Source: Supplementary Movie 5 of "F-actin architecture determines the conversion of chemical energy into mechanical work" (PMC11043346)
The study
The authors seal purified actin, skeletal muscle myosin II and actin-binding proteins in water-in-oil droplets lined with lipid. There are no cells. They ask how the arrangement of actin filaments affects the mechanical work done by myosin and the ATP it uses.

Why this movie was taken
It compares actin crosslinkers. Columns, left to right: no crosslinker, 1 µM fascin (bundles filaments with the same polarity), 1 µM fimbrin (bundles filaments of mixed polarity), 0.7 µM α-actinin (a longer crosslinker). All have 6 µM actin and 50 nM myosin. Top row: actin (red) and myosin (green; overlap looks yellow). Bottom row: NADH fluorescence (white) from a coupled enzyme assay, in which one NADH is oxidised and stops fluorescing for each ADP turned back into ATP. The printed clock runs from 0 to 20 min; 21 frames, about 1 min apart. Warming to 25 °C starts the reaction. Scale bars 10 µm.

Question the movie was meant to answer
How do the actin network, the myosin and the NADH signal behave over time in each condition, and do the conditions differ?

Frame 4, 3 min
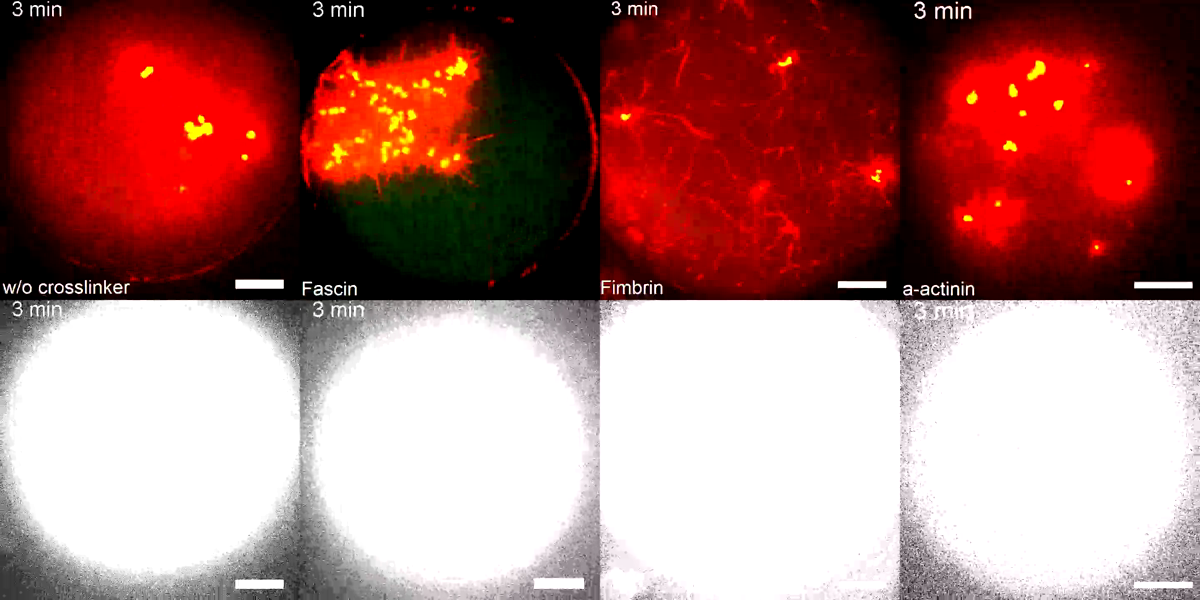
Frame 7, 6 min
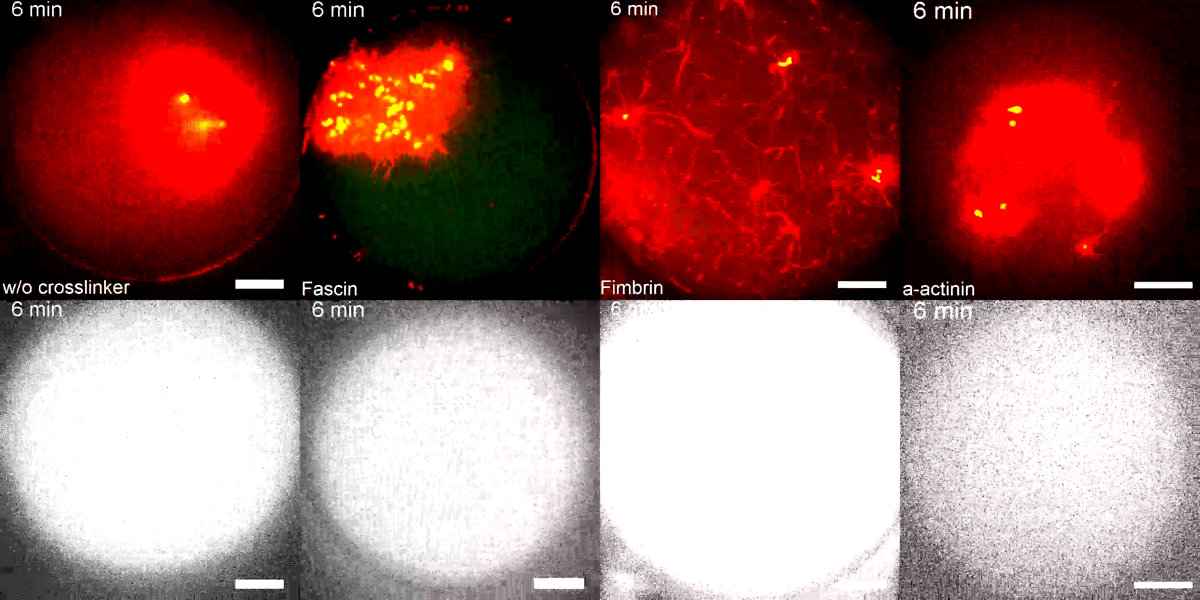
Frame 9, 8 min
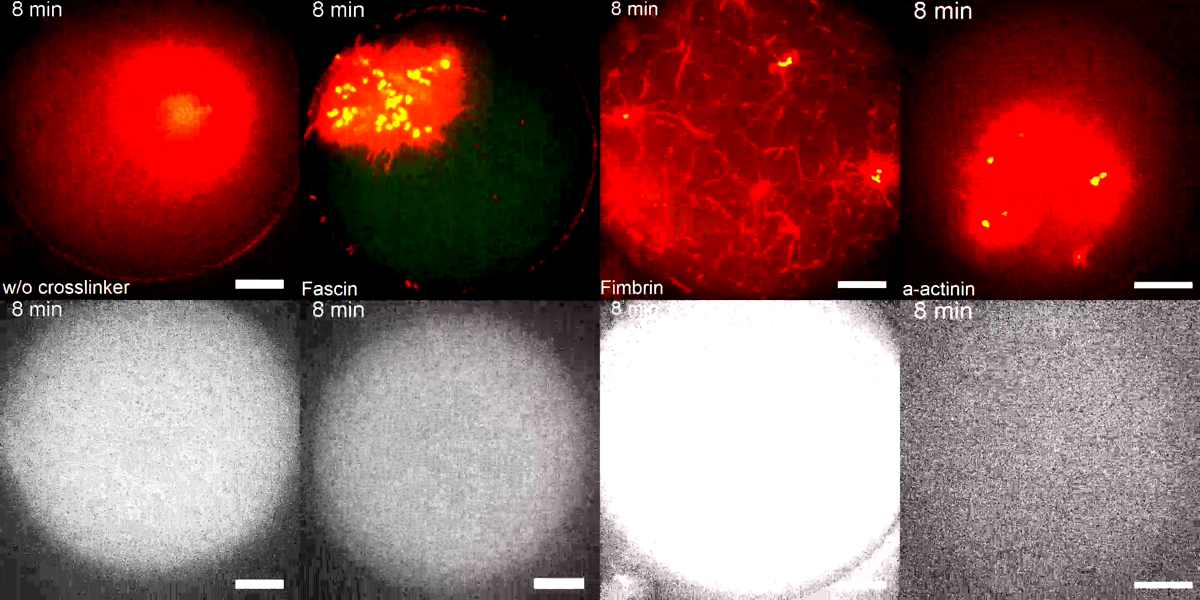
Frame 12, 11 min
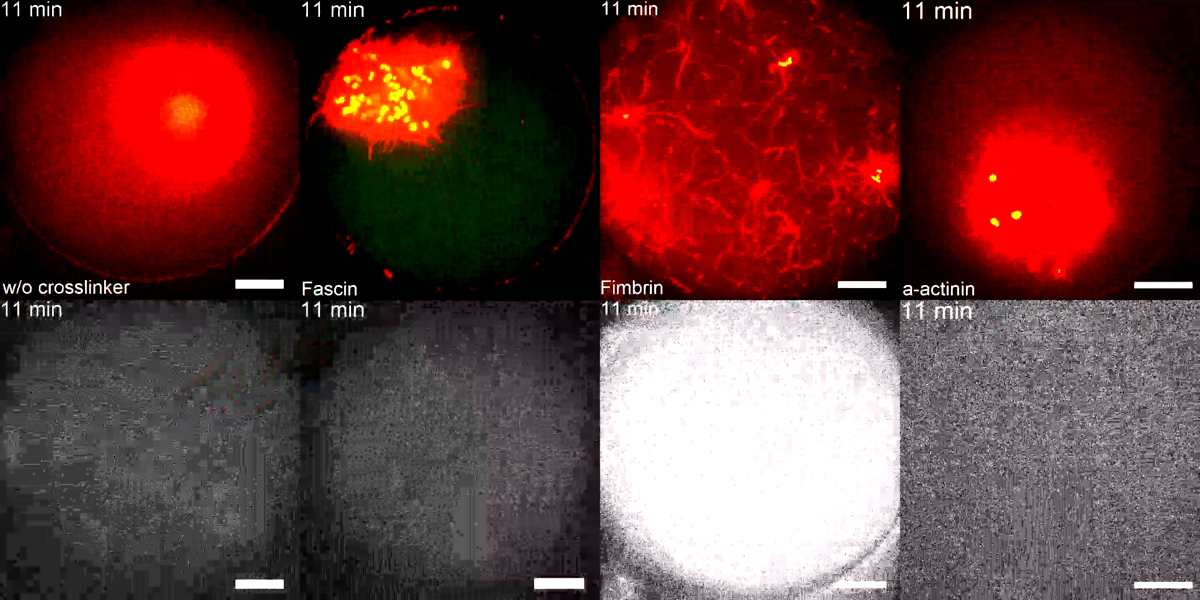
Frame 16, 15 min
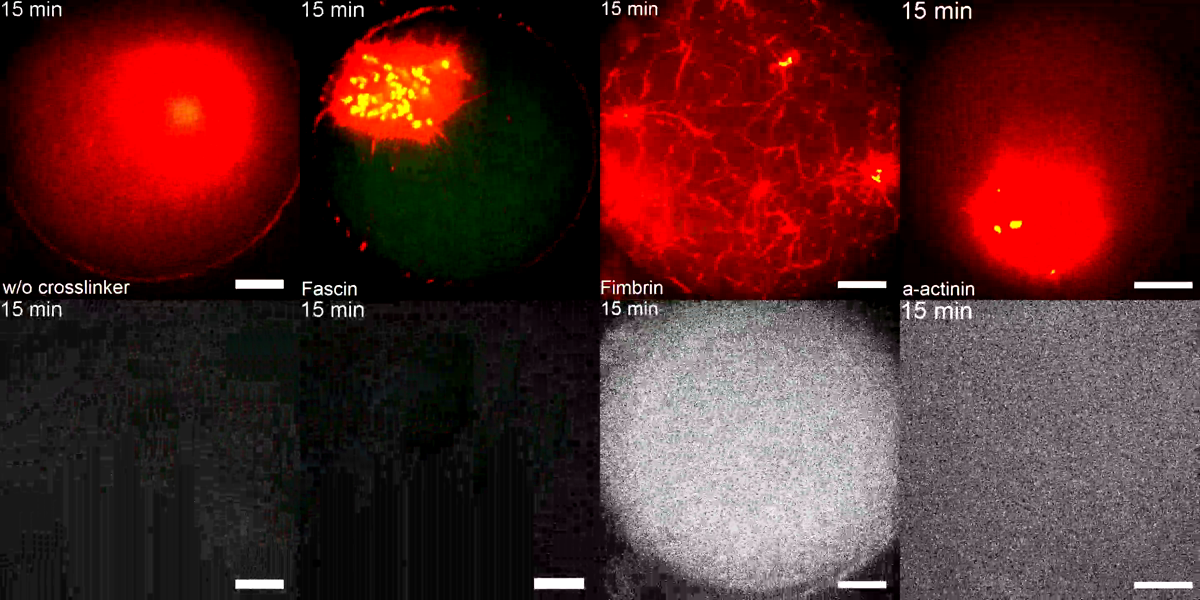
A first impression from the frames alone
NADH curves cross: fascin starts falling earlier but finishes later than no crosslinker. Frames: fascin drops below saturation first (6 min) and is clearly dimmer at 7-8 min. By 11 min the two look similar, and fascin is faintly visible at 12 min and reaches background last (15 versus 13 min). Fascin's fall therefore seems to flatten, whereas the uncrosslinked fall stays steep to its end. The flattening overlaps with the slowing and stall of fascin's contraction. Inference: motors in the compacted, polarity-aligned mass may cycle more slowly once sliding is resisted or run out, so ATP use would change with network state and not be fixed by the crosslinker. A single early or endpoint reading would miss this. Unequal display scaling, gamma and an unsaturated tail are alternatives.

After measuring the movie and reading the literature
Fascin NADH crossing: mostly display, otherwise already plotted
In one pair of droplets the fascin NADH signal appears to start falling before, and finish falling after, the one without crosslinker, but the early start depends on clipped brightness scales, the later finish is already plotted in the paper, and the small slowing near the end cannot be tied to the network stalling.

What cannot be tested comes first. Raw intensities and starting NADH are unavailable, the droplet cores are saturated until 6-7 min, and only two fascin droplets with myosin are shown. Whether ATP use slows because contraction stalls is therefore untested.

Each NADH lost marks one ATP recycled. In this pair of droplets the displayed curves do cross: fascin is dimmer at 8 min (189 vs 228), equal at 11 min (80 vs 81) and brighter at 12 min (49 vs 37). Frames for 9-10 min are repeats.

The earlier start is not established. Fascin only leaves saturation first, while halo light dims in both from the first interval. What appears to be the same uncrosslinked droplet is shown in Movie 1 at another brightness; that alone moves its apparent start from 8.2 to 6.5 min, before fascin's 7.2, but hardly moves its end. Straight synthetic curves with fitted gains come close to the crossing, showing that display can suffice, not that it is the cause. One test leans the other way: normalizing by unsaturated halo leaves fascin somewhat lower at 7 min (0.38-0.48 vs 0.48-0.54) and higher at 12 min. It relies on extrapolation and the two sides disagree, so I put display sufficiency at 0.65. In Movie 6 (1 of 1 other pair) the order is reversed.

The flattening is modest. Fascin slows to 0.78 +/- 0.07 of its rate at 11-13 min, and the Movie 6 fascin droplet slows too, so 2 of 2. Uncrosslinked droplets in Movies 2 and 6 have similar tails (0.76 and 0.67, against 0.77 and 0.69 for fascin), while the uncrosslinked droplet here stays nearly steady.

Timing gives no support to stalled motors. Fascin mass shrinkage slowed about sevenfold between 2-5 and 11-13 min; the measurable NADH slope fell about a fifth. The uncrosslinked network stopped shrinking by 6-8 min, yet its NADH fell steeply until 12 min. Assay limits near zero NADH may explain the tails (inference).

The paper plots the calibrated comparison. In Fig. 2h the means overlap with a very slight crossing near 4-5 min, then fascin stays higher until about 15 min, its slope a little lower than at first; bands overlap. Rates do not differ significantly. Supplementary Figs 2, 8 and 9 and Fig. 4 add no within-run change. State-dependent energy use is proposed by calorimetry and simulation. What is real here is already plotted; what would be new, a stall-linked slowing in fascin, is neither shown nor fully excluded.

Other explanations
1. Motors slow because fascin contraction stalls (the reader's reading): about 0.06. For: tail slowing in 2 of 2 fascin droplets; Fig. 2h mean slope is a little lower after about 6 min. Against: mass shrinkage fell about sevenfold (about 1250 to 190 px/min, 2-5 vs 11-13 min, threshold 220) while the measured NADH slope fell about 22%; the uncrosslinked network stopped shrinking by 6-8 min (rough threshold) with steep NADH loss to 12 min; tails round without fascin too; Movie 6 crosses the other way. The NADH slope during the fastest shrinkage (2-5 min) is saturated, so the key correlation is untested. 
2. Assay end effects near zero NADH (LDH limitation, sub-linear calibration, background): about 0.5 as the main cause of the tail. For: tails in droplets without fascin; Supp. Fig. 1 low-NADH points fall on or below the line. Against: alpha-actinin in Movie 6 ends rather abruptly (0.87), and the uncrosslinked droplet here does too. Inference, not tested. 
3. Black-level noise clipping: contributor about 0.2. Simulation reaches only 0.89-0.93; Movie 6 fascin rounds with floor 47. 
4. True droplet-to-droplet rate or size difference: about 0.6, compatible with the best explanation. Rates 50.2 +/- 12.0 vs 41.9 +/- 14.5 uM/min, n.s.; in Supp. Fig. 2E fascin ATP rate rises with droplet diameter (starred). 
5. Photobleaching or fascin acting on the assay without myosin: unlikely. Control stays near 1, and fascin without myosin is like actin without crosslinker, about 2 uM/min, n.s. (Supp. Fig. 9).

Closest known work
Nearest: PMC11043346 (opened; source). Fig. 2h already shows fascin later than uncrosslinked, with nearly the same early fall. What is left as new: only the untested link between late slowing and contraction stall. 
PMC13320965 (opened, passages; bioRxiv 2026 preprint): calorimetry of fascin and alpha-actinin actomyosin; energy use depends on network state and load-dependent ATPase. Compares myosin amounts in gels with little contraction, not time within a contracting droplet. 
PMC6501337 (opened, passages; MEDYAN simulation): total dissipation falls to a low steady value as networks reorganize; generic crosslinkers, simulation. 
PMC3388086 (opened, passages): fascin active gels contract in waves; no ATP-use measurement in the passages returned. 
PMC6251913 and PMC3162599: abstracts seen only.

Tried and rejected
Halo normalization: leaned toward a surviving crossing, against my reading; kept as weak counter-evidence because sides disagree and it extrapolates. My first wording, that both curves are straight from time zero and the whole crossing is artefact, is withdrawn: before 6-7 min the core is saturated, and fascin slows to 0.78 of its rate. Tail-rounding index as evidence for fascin-specific flattening: 0.74-1.00 for one uncrosslinked droplet depending on gain and sampling. Black clipping as sole cause of the tail: insufficient. The synthetic fit used gains chosen to match, so it shows sufficiency only. Movie 7 as control: saturated. Uncrosslinked network area is a fixed threshold on a partly saturated channel: rough only.

